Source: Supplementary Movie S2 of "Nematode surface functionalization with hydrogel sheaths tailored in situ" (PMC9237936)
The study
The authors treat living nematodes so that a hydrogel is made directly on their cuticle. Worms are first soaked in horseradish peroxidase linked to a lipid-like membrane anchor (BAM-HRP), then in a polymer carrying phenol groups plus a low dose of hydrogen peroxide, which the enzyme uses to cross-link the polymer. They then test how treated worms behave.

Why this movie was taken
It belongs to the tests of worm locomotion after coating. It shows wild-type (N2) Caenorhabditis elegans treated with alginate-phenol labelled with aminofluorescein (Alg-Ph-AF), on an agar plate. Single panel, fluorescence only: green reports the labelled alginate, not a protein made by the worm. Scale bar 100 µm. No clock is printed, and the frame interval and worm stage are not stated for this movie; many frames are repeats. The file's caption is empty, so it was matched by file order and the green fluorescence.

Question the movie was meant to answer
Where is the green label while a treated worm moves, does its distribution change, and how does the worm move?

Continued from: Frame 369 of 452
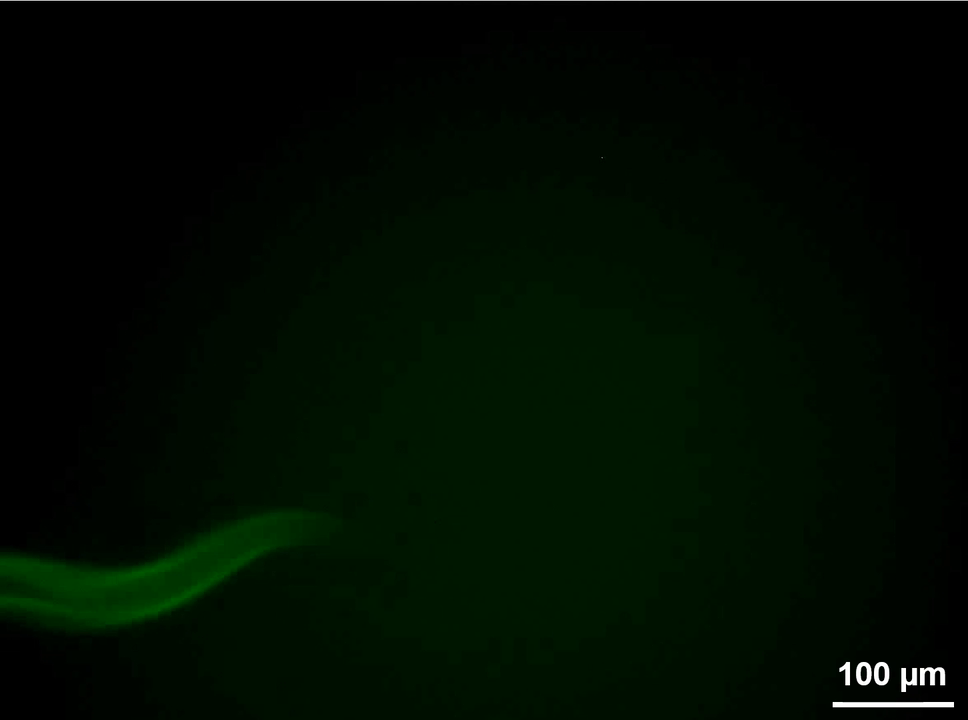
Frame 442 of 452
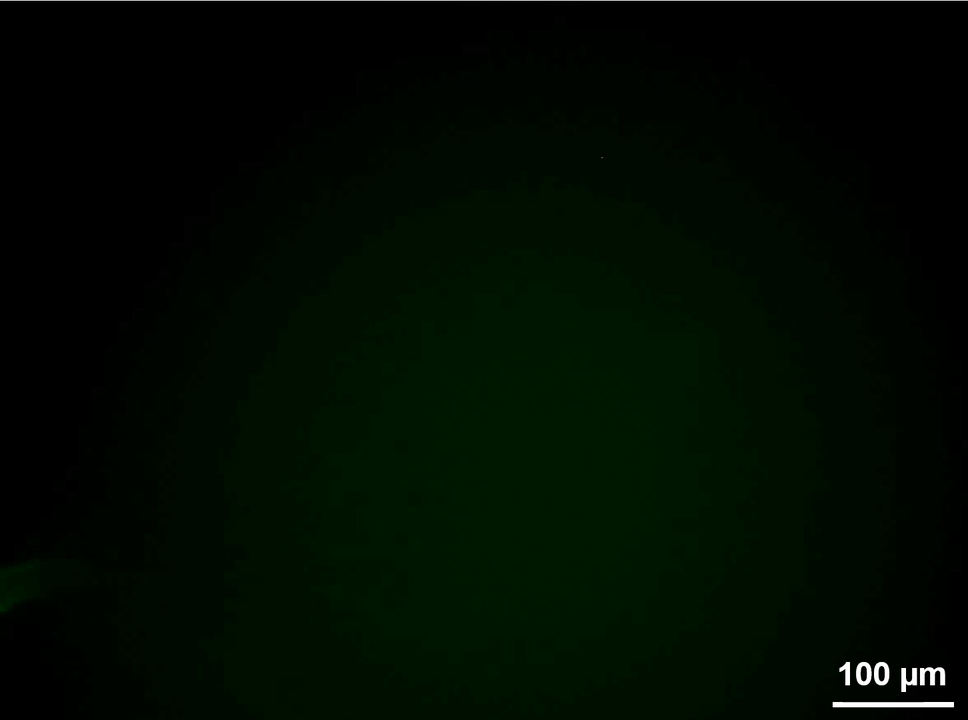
The coated worm crawls almost completely out of view, its tail advancing roughly 230 µm through about two further half-cycles. The bend ahead of the tail passes rearward, the tail swings to one side, and then the next, opposite bend reaches it. Waves of alternating muscle contraction therefore still reach the coated rear as the head leads the worm away. The bends left in view are too few and too shallow for a firm slip estimate, and without timing the larger advance does not show a faster worm.

Alginate label follows both flanks of the rear as it straightens, favouring a surface coat there, but the region with the inset line has left view, so internal dye further forward remains untested. The remaining tail is very faint, as expected for its dim tip at the poorly lit edge. No label trail marks the vacated path, so at this sensitivity the sheath stays with the worm throughout, although its effect on speed or grip would need an uncoated control.

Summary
C. elegans crawls by contracting body-wall muscles alternately on its dorsal and ventral sides. Pressurised body contents and an elastic cuticle turn this into bends that travel tailward and push against the agar. The peroxidase anchor is meant to form alginate gel on that cuticle, so the sheath must flex with every bend. One end enters first (frames 1–46), and bends repeatedly form behind it and pass rearward (83–154), so it is probably the head. The whole worm, about 650 µm long and so perhaps L4, is in view by frame 188, when the head bends deeply. By frame 225 that swing has become ordinary forward crawling. The head leaves view by frame 297, bends keep running out at the tail, and only a faint rear remains at 442. Each new posture is about half a wave after the last, and the tail gains roughly 65–125 µm each time. Bends also drift rearward on the agar by about 20–75 µm, suggesting slip from frame 83 on. With no clock, this gives distance per half-wave but no speed or bending frequency.

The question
The movie answers partly. Alginate label runs along nearly the whole body, strongest along both flanks at most bends, and fades at head and tail (frames 117, 225, 297). This favours a cuticle coat, but internal dye is not fully excluded. The label stays continuous through opposite bends; its inner pattern varies with posture, but no lasting redistribution, peeling or trail is visible (83–442). Slow or very faint loss could be missed. The worm crawls forward by head-to-tail undulation, with no reversal. Without timing or a matched uncoated control, the movie cannot show that speed or grip is normal.

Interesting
First, both tapered ends stay dim, the tail even in the best-lit area (frames 188, 297), where brightness along its centre falls to about a third of midbody. They may bind less anchor or carry thinner gel, though narrowness, defocus or, at the swinging head, blur could contribute. The dimness is clear; its cause is uncertain. Confocal sections with separately labelled anchor and alginate would test this.

Second, the apparent inner streaks are probably mostly motion blur. Where the lines close in on the midline, the outline swells to about 55–68 µm; where they lie near the edges it is about 50 µm, and the same body region can switch between the two (188, 225, 262). Roll, folds or internal dye would not widen the outline in this way. One short stretch a little behind the head is inset repeatedly; because the postures come about half a wave apart, it may simply be caught on a slope each time, but dye in the pharynx or gut remains possible. Short exposures of immobilised worms and controls without peroxidase would separate these.

Third, rearward drift takes up about a third of the wave, sometimes nearly matching the tail's advance (262, 334). Crawling on agar is usually described as nearly slip-free (PMC2430527). In the companion movie, drift is only about a tenth of the wave or less in one coated and one uncoated adult, so a coat does not by itself cause large slip. Those worms are larger and their gel is not stated, so the softer grip here could come from this plate, the worm's size or this alginate. Slip is likely, a gel effect only a guess. Timed tracking of coated and uncoated siblings beside fixed agar markers would test it.

